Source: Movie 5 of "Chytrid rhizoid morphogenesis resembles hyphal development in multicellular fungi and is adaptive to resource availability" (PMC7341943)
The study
The authors film living cells of the unicellular chytrid fungus Rhizoclosmatium globosum (strain JEL800) with confocal microscopy, trace their rhizoids in 3D with neuron-tracing software, and measure how the rhizoid system develops under different conditions. A chytrid cell has a thallus (the cell body) anchored by rhizoids, threadlike structures without nuclei used for attachment and feeding.

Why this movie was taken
It is part of the basic description of development; the text cites Movies 1–5 together, with five cells analysed. No inhibitor or starvation treatment is mentioned for this set. Per the general methods, plasma membranes are labelled with the dye FM 1-43, shown here in grey. Single panel: a 3D view of the confocal stack inside a white bounding box, with coloured axes at lower left. The printed clock runs from 01:00 to 11:00, read as hours:minutes; 21 frames, so about 30 min apart. No scale bar is visible.

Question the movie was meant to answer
How do the size and shape of the rhizoid system change over time in a single cell?

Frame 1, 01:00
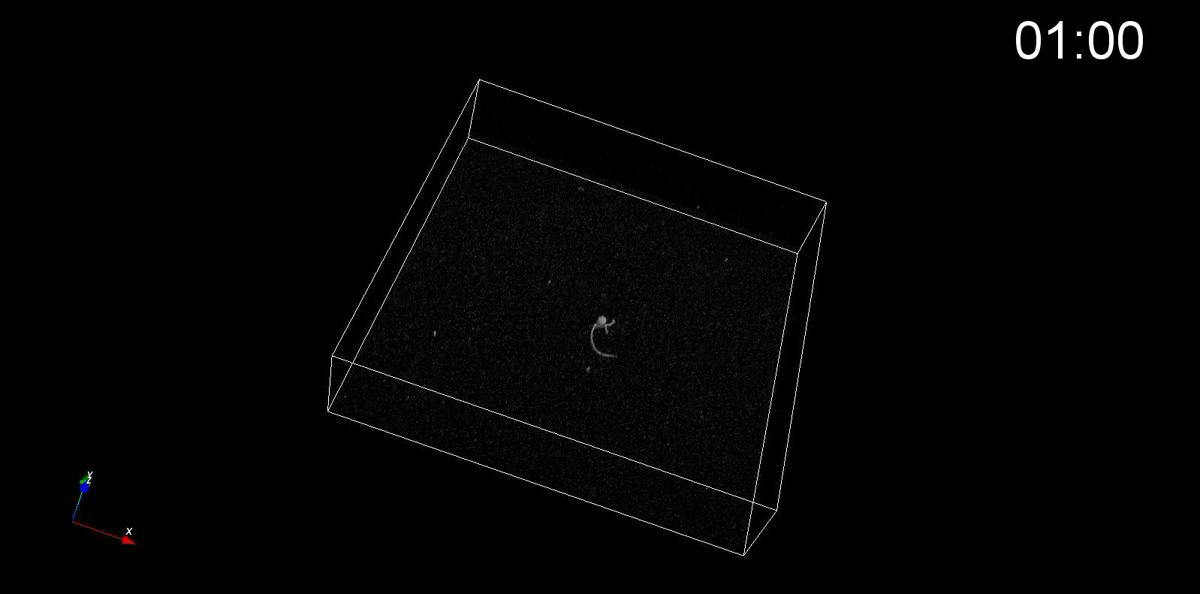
This chytrid is a single cell with two working parts: a rounded thallus, which will hold the nuclei and eventually become the sporangium, and anucleate rhizoids that anchor it and take up food. In this species a swimming zoospore settles, retracts its flagellum or sometimes sheds it, builds a wall and starts its rhizoids from a germ tube (PMC8887899). The thallus then supplies membrane and wall material to rhizoids that lengthen and branch, and absorbed nutrients pass back to it. FM 1-43 inserts into the plasma membrane, so it outlines both parts, and the experiment follows how one cell invests in rhizoid length and branching over ten hours.

At 01:00 the cell is a young germling that is already polarised. A short process leaves the base of its small, round thallus and already forks; this is most likely the young rhizoid. Outgrowth and branching have therefore begun before the thallus has visibly enlarged much, probably because attachment and surface for uptake come first. From another side of the base runs a slender, unbranched thread about five thallus diameters long. It could be an early rhizoid, but its smooth, even curve and separate position also suit the zoospore's flagellum; later elongation or branching would settle that.

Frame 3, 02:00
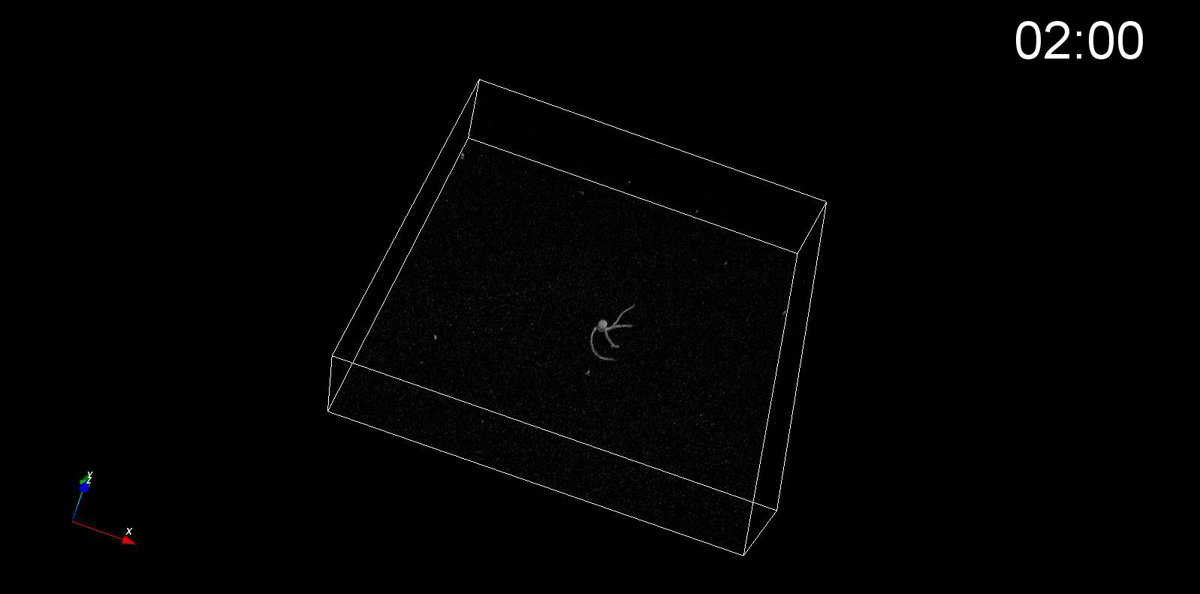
The cell is putting its growth into the short, forked process beside the thallus, which is now clearly a young rhizoid system. Three arms already run outward by 01:30, and all lengthen by 02:00, when two of them are about as long as the gap between the thallus and the far bend of the curved thread. The arm nearest the thread turns or begins to fork at its end. The extension looks tip-led, as expected if vesicles deliver membrane and wall material to the apices, though the dye cannot show that delivery. One arm also changes angle between 01:30 and 02:00, so it is probably still flexible and not firmly attached along its length.

The curved thread keeps the same length and does not branch while its neighbours grow several-fold. This weakens the rhizoid reading: the zoospore's flagellum, left on or beside the cell, now seems more likely, though a stalled rhizoid remains possible. The thallus has enlarged only slightly, so outgrowth still outpaces body growth.

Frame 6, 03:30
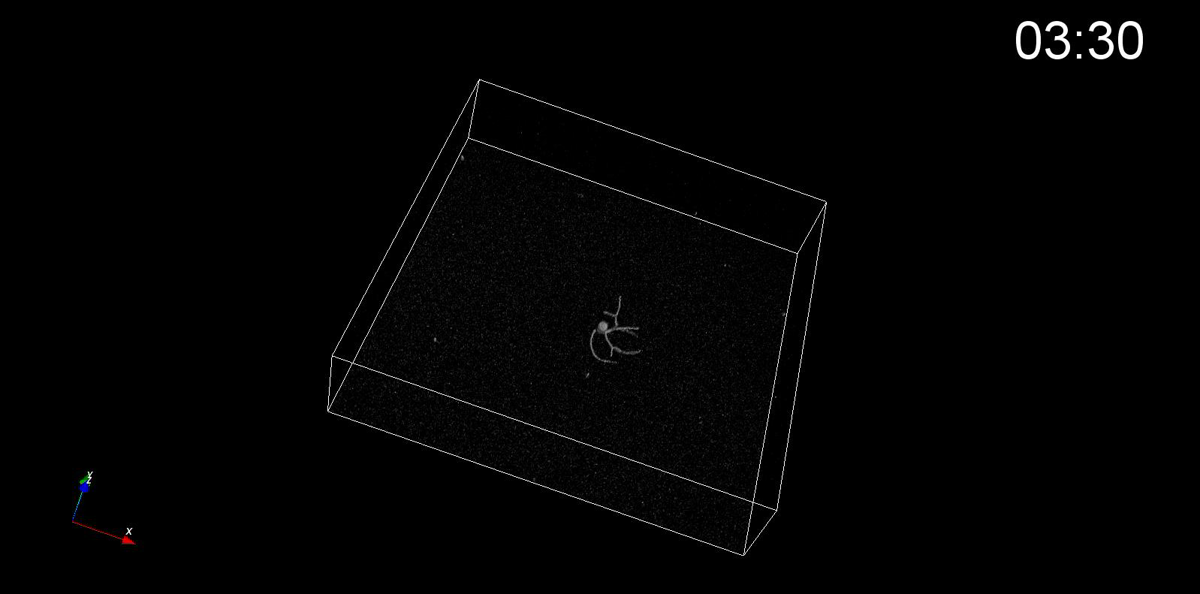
The cell is now adding growing tips as well as lengthening its arms, turning three simple processes into a branched rhizoid system. The arm farthest from the curved thread forks near its end by 02:30, and both limbs persist. The arm nearest the thread, whose end was ambiguous before, is clearly forked: one limb lengthens markedly while its sister stays short. That fork keeps its distance from the thallus, as expected if extension is confined to the tips. By 03:30 the middle arm, which has lengthened little, has a faint new limb beside it, attached well behind the tip, so it is probably a lateral branch. More tips presumably mean more sites of wall delivery and more absorptive surface.

The first fork lies progressively closer to the thallus and its limbs swing apart. Tip growth cannot do this, so the arm is probably bending or tilting in depth, still unanchored; retraction is less likely. The thallus enlarges slightly. The curved thread remains unbranched and essentially unchanged, further favouring a flagellum or a stalled process.

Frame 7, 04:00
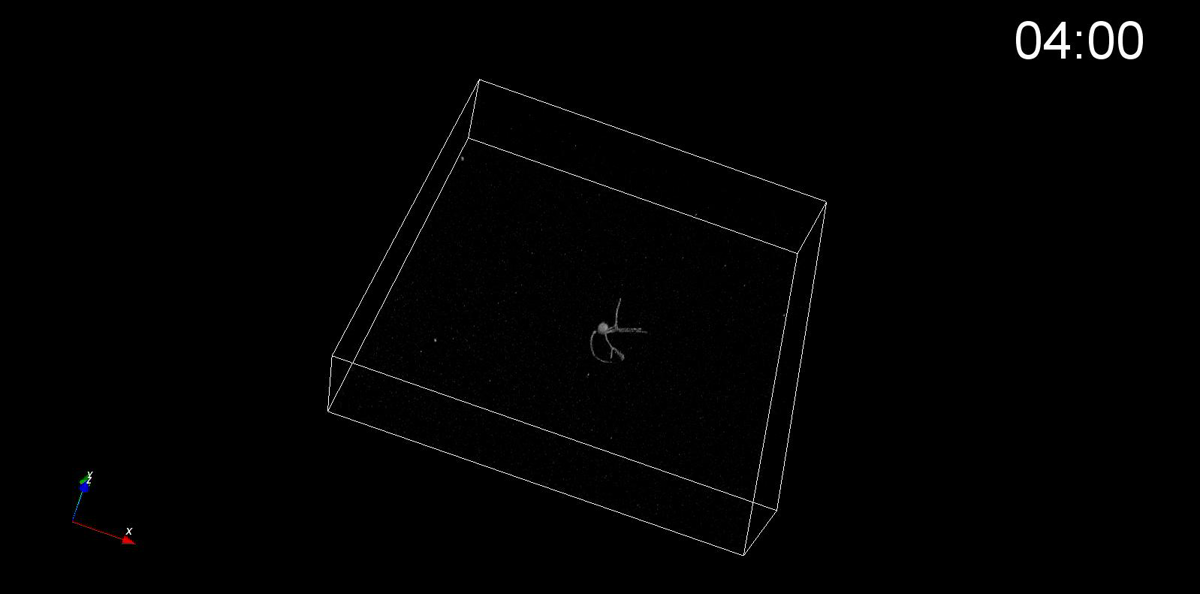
The rhizoid system is mostly rearranging over this half hour, and clear growth is confined to the middle arm. Its faint lateral branch now reaches beyond its neighbour, and the two run nearly parallel, supporting the earlier reading of a real, growing branch.

Elsewhere the visible system looks smaller. The arm nearest the curved thread keeps its fork and short limb, but its long limb now appears roughly half as long, broad and redirected. Such a stubby profile suggests that the limb has tilted in depth, or lies across another branch, rather than been resorbed. The side limb of the arm farthest from the thread is no longer distinct. It may have swung behind its parent, retracted or faded below detection, since thin processes are dimmer while the thallus is not. My statement that both limbs persist therefore holds only to 03:30.

Several limbs reorienting together probably means the rhizoids remain flexible and poorly anchored. The thallus changes little. The curved thread shows no growth, and a narrow gap now separates its blunt near end from the thallus, where a bridge of signal was present earlier. This favours a shed flagellum over a working rhizoid, although a thin neck below detection could still connect them. Its far end is fainter, so slight apparent shortening is inconclusive.

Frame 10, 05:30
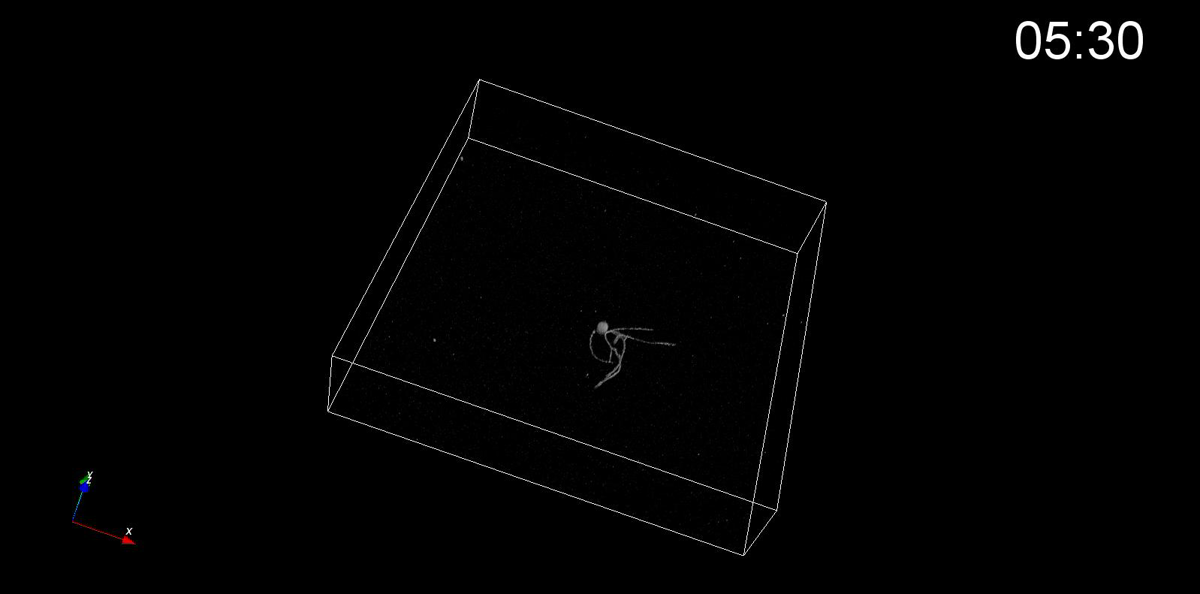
The cell has returned to clear net growth, most plainly in the middle arm's two branches. They diverge by 04:30 and keep lengthening; the one nearer the curved thread gains more than half its 04:00 length by 05:30. The original tip and its lateral branch are therefore both active, probably each with its own supply of membrane and wall material.

The arm nearest the thread also has a long limb again, supporting tilting rather than resorption at 04:00. The arm farthest from the thread shortens and kinks by 04:30, then loses its outward profile by 05:00. Meanwhile a long process from the same region sweeps across beneath the thallus and then lies along its neighbour's limb. This is probably that arm or its missing side limb swinging through depth, although retraction plus a new branch is possible. Whether the touching limbs merely overlap or fuse cannot be resolved.

The thallus enlarges slightly, so growth still favours the rhizoids; the curved thread stays inactive.

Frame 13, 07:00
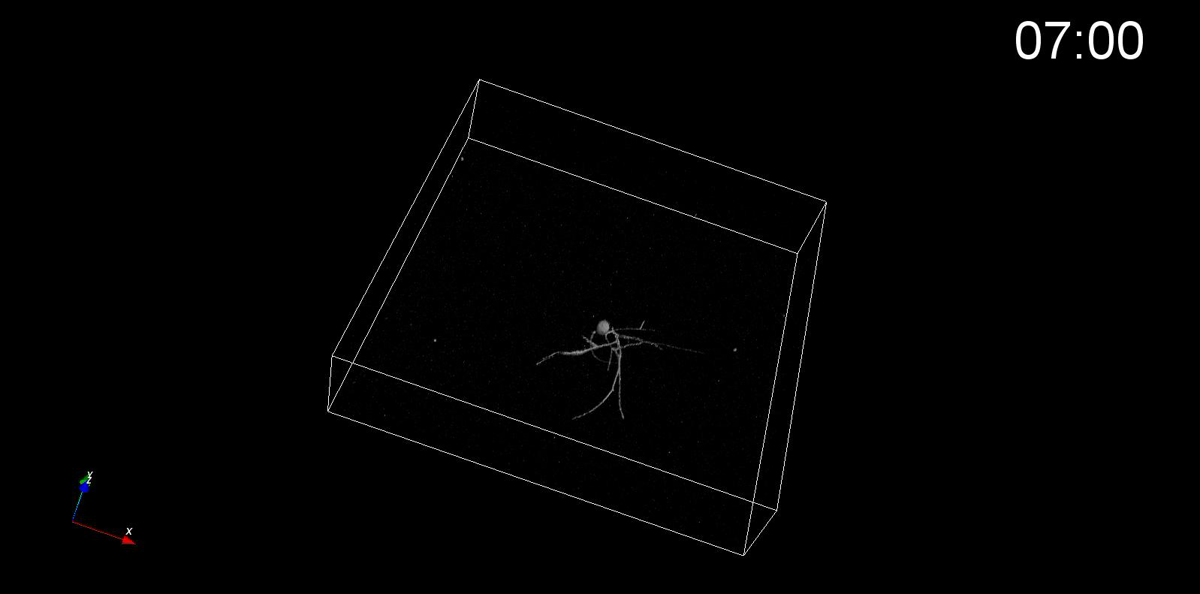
The cell is now expanding its rhizoid system on several fronts, by tip extension and by adding branches. The two limbs that lay together beneath the thallus separate by 06:00, so they had overlapped rather than fused, and the longer one extends markedly into a curved limb. By 06:30 a long straight limb meets it as if forming a fork. The meeting point slides toward the thallus by 07:00, and the straight limb can be followed past it toward the thallus base, so the two probably cross. The straight limb is then most likely the separated sister, swung and straightened. Another long process crosses the curved thread by 06:30, already carrying a short side limb. A faint process reached only to the thread at 06:00, so this one has probably both grown and tilted into view.

Growth differs among tips. From 06:30 to 07:00 the two lower limbs lengthen modestly and their outer stretches hold position, perhaps because they are better anchored, while the crossing process and the longer middle branch advance more. The shorter middle branch has stalled, but a short side limb now sits near its end. Tips therefore seem to draw unequally on a shared supply of wall and membrane.

The thallus enlarges modestly, probably supported by the wider feeding surface. The curved thread remains inactive.

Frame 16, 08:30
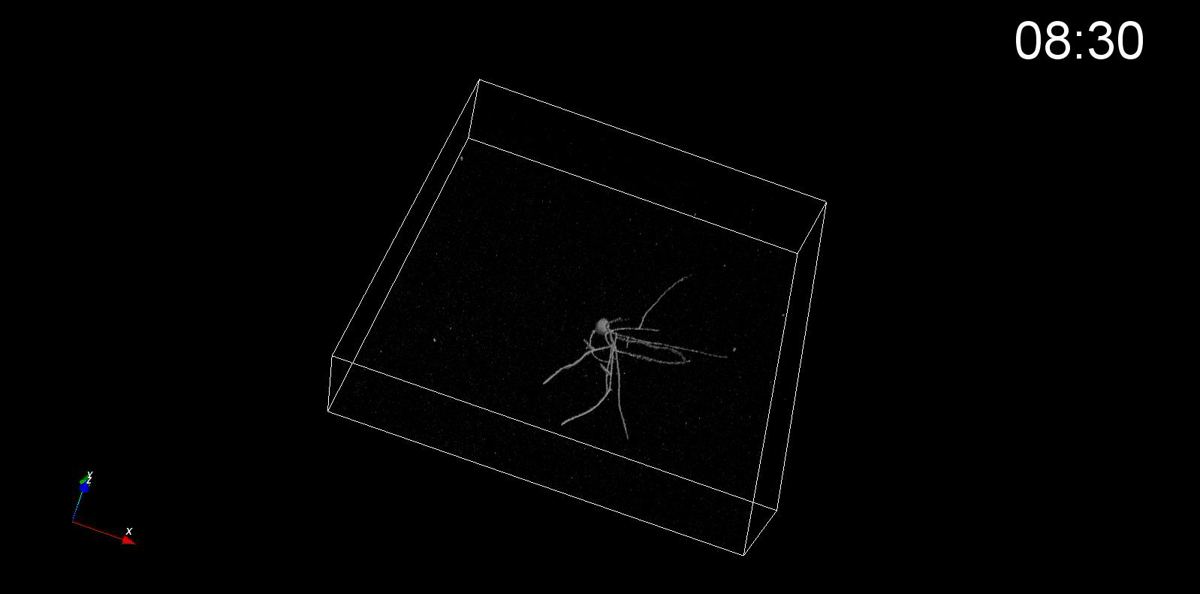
The cell is now extending its rhizoid system most strongly through a new lateral. The short side limb on the stalled middle branch grows at a fairly steady pace into one of the longest outer limbs, while its base stays put and its parent's tip barely advances. This confirms a real branch and tip-led extension, and wall and membrane supply has probably shifted from the old tip to the new one. The longer middle branch also gains length, mostly after 08:00.

The two lower limbs separate almost to the thallus by 07:30, so their apparent fork was a crossing. The straight one lengthens again after 07:30, a short side process becomes clear on the stem of the curved one, and beside that stem the long-idle short limb of the first forked arm grows out. The curved limb's stem shifts sideways while its outer stretch stays put, as if anchored only toward its end.

Other rhizoids still move. The process crossing the curved thread swings by 07:30, then holds position without lengthening, perhaps newly anchored. A short process swings about beside the thallus, another limb sweeps across the middle branches, and by 08:30 two processes meet at their far ends. Fusion is possible, but overlap in depth explained the earlier contacts.

The thallus enlarges little and the curved thread remains inactive, so visible growth still favours rhizoids.

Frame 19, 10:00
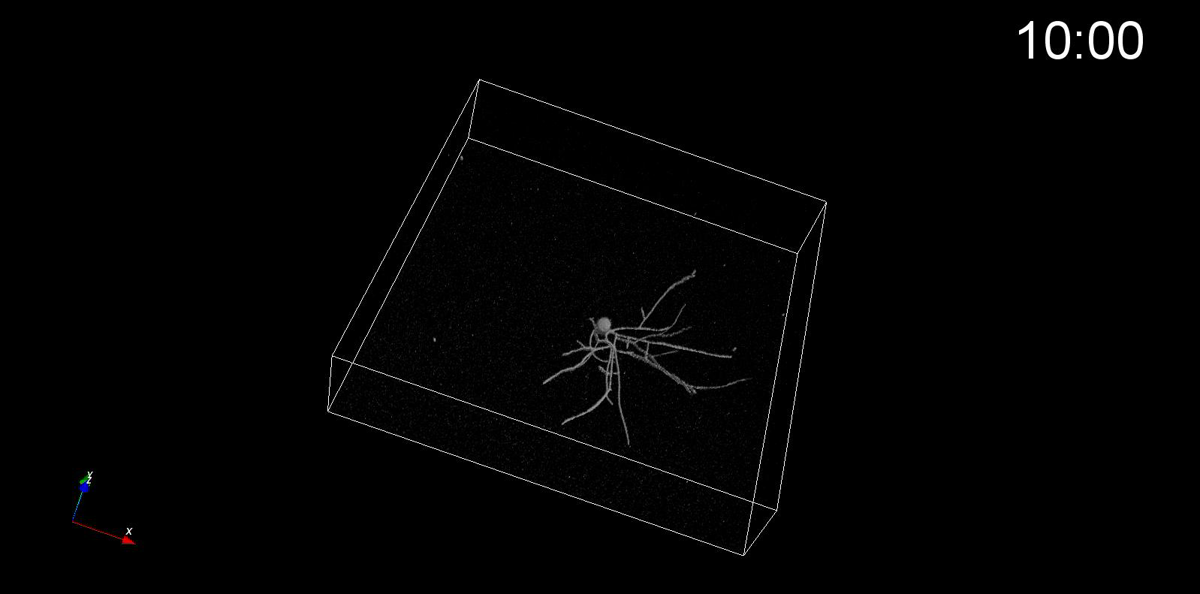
The cell now shifts from extending most of its main rhizoids to adding shorter branches behind their tips. Several long outer limbs, including the fast lateral I noted at 08:30, advance little. Meanwhile a short lateral stands near that lateral's base by 09:00. On the side of the thallus nearest the curved thread, the old side limb of the crossing process lengthens and shows a fork, so some of this filling-in comes from existing branches restarting. A twig beyond the stem of the curved lower limb may be a new lateral, but it lies in line with the short limb growing beside that stem and is more simply its advancing tip. New growth sites are probably being set up in existing wall, filling space already reached, although stronger signal after 09:00 may reveal some older twigs.

Extension continues strongly in one place. The two processes that met at their ends separate by 09:00, so they had only overlapped; the one nearer the middle branches becomes one of the longest limbs, and the pair lies together again along its inner length by 10:00. The stalled middle branch appears to resume growth, but a neighbouring limb crosses there and may be what is seen.

The short process beside the thallus keeps swinging around it, still unanchored. The thallus enlarges slightly, and the curved thread stays inactive.

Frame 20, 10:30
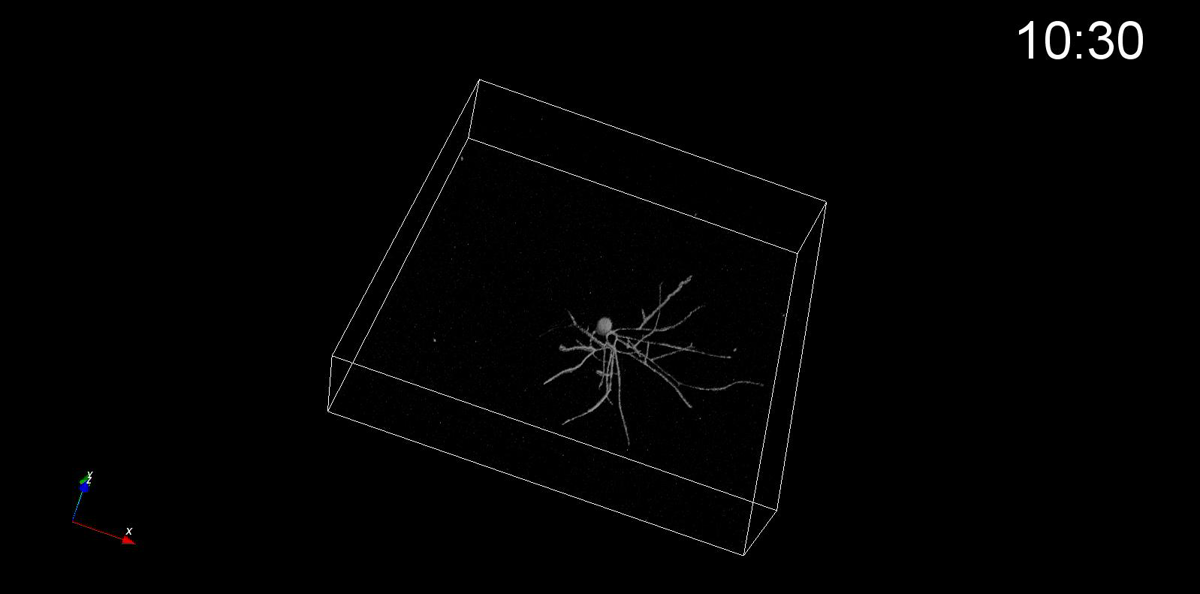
The rhizoid system now shows two behaviours side by side. Three outer limbs, the two lower ones and the one beyond the curved thread, keep their positions and barely lengthen, so they are probably anchored and have largely stopped growing. The rest of the system still moves.

The pair of limbs lying together on the far side separates along its outer length: one is straight and unbranched, while the other bends outward and advances. Once again, they had overlapped rather than fused. A finer limb between them and the thallus swings steeply across its neighbours, and two others reach farther, although straightening could account for part of this.

On the opposite side, a forked process with one long, faint limb now projects past the thallus. It is probably the short process I saw swinging at 10:00, which must then have been partly hidden or foreshortened; rapid growth may also contribute. A thin process appears beside the stem of the curved lower limb, either a new lateral or a displaced one.

The thallus enlarges slightly.

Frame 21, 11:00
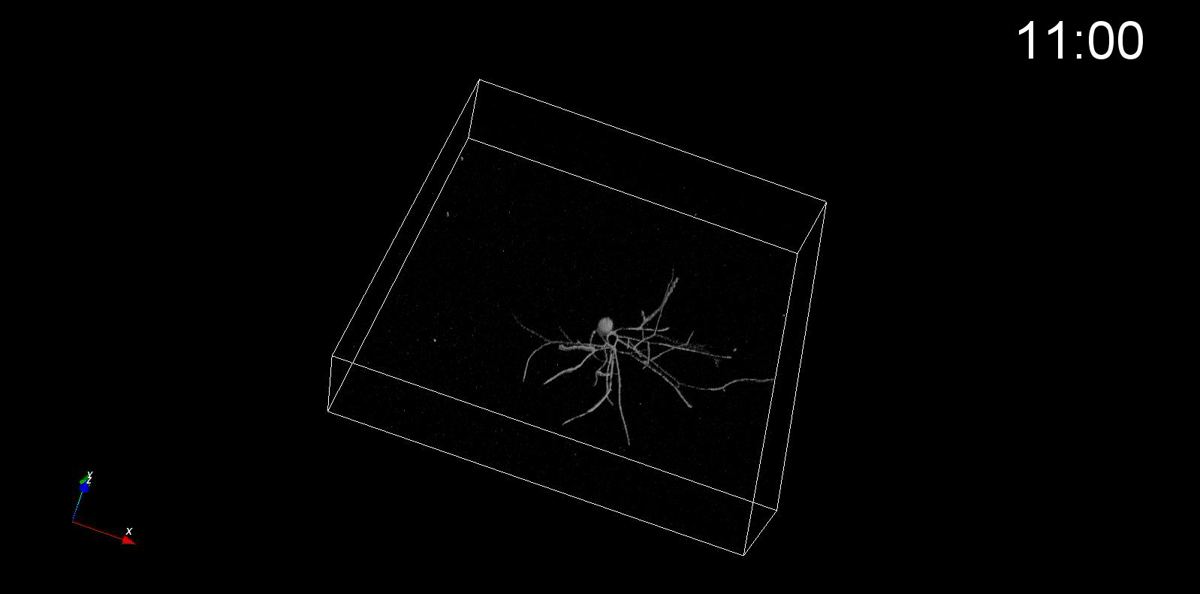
The rhizoid system keeps widening, with an anchored part and a mobile part. The forked process beyond the thallus now has a long stem and two far-reaching limbs, one faint and one hooked. That much added reach in half an hour probably combines swinging out of a foreshortened position with tip growth. On the far side, the thick straight limb swings against a thinner one while its neighbour shortens in profile; smeared signal nearby suggests a limb moved during the scan. The outermost limb advances to the edge of the imaged volume and shows a short side bud. The two lower limbs hold still.

Over ten hours, one cell has built a wide, many-tipped feeding network by tip growth and lateral branching while its thallus widened only about 1.7-fold, with no spore release seen.

The curved thread persists in place. A flagellum still attached is unlikely, since this species normally retracts and degrades it over about two hours (PMC12659703), but it sometimes sheds it (PMC8887899). The thread's constant length while it could be followed, the narrow gap that opened at its near end and its fixed position among swinging limbs fit a shed flagellum stuck to the surface best. A stalled rhizoid remains possible.

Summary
This single chytrid cell builds an anchoring and feeding network of anucleate rhizoids supplied by its thallus. FM 1-43 outlines the membrane of both parts. At 01:00 the germling is already polarised, with a small thallus and a short forked process; a curved thread lies at its base. By 01:30 the forked process has three arms, and by 03:30 these have forked and gained a probable lateral. Visible reach dips at 04:00, probably because flexible limbs tilt in depth, and growth resumes by 05:30. By 07:00 long limbs run out on several sides. One lateral then extends steadily to 08:30, and from 09:00 shorter branches grow behind older tips while some outer limbs nearly stop. From 10:00 to 11:00 the two lower limbs hold still while other limbs swing or advance, one reaching the edge of the imaged volume. Tip growth fed by secretory vesicles, and nutrient return to the thallus, are inferred from other work. No spore release is seen.

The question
The movie answers the question clearly for direction and partly for amount. The rhizoid system grows from one short forked process (01:00) to a few arms (03:30), to long outer limbs (07:00), to a wide, many-tipped network (10:00, 11:00). Its reach increases more than tenfold, while thallus diameter rises about 1.7-fold, which for a sphere means roughly a fivefold gain in volume. Its shape changes from compact and forked to radiating, with later branches behind the tips. Four companion cells filmed the same way also end as wide, branched networks. Exact lengths, tip counts and branching rates need the 3D tracings, because limbs tilt, overlap and finally reach the imaged edge; several apparent forks and contacts turned out to be crossings. This is one cell, with no scale bar.

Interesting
The curved thread neither grows nor branches, a narrow gap opens between it and the thallus by about 04:00, and it stays in place while rhizoids swing past. It is probably the zoospore's shed flagellum stuck to the surface: this species usually retracts its flagellum but sometimes sheds it (PMC8887899). A stalled rhizoid remains possible. Its inactivity is fairly certain, its identity is not. Tubulin and wall labelling, with filming from zoospore settlement, would separate the two.

Neighbouring tips grow unequally: the middle branch stalls by 07:00 while its new lateral extends to 08:30. Tips may compete for a shared supply of membrane and wall material, or respond to local conditions. The contrast is moderately sure, the cause is a guess. Laser ablation of the fast tip should revive its neighbour if supply limits growth.

Some limbs swing for hours while the outer parts of the two lower limbs hold position from about 06:30. Attachment may occur at particular sites and come late. The movement is real relative to the surroundings, because fixed specks stay put while limbs swing, but medium flow could drive it. Controlled flow and surfaces of different adhesiveness would test this.

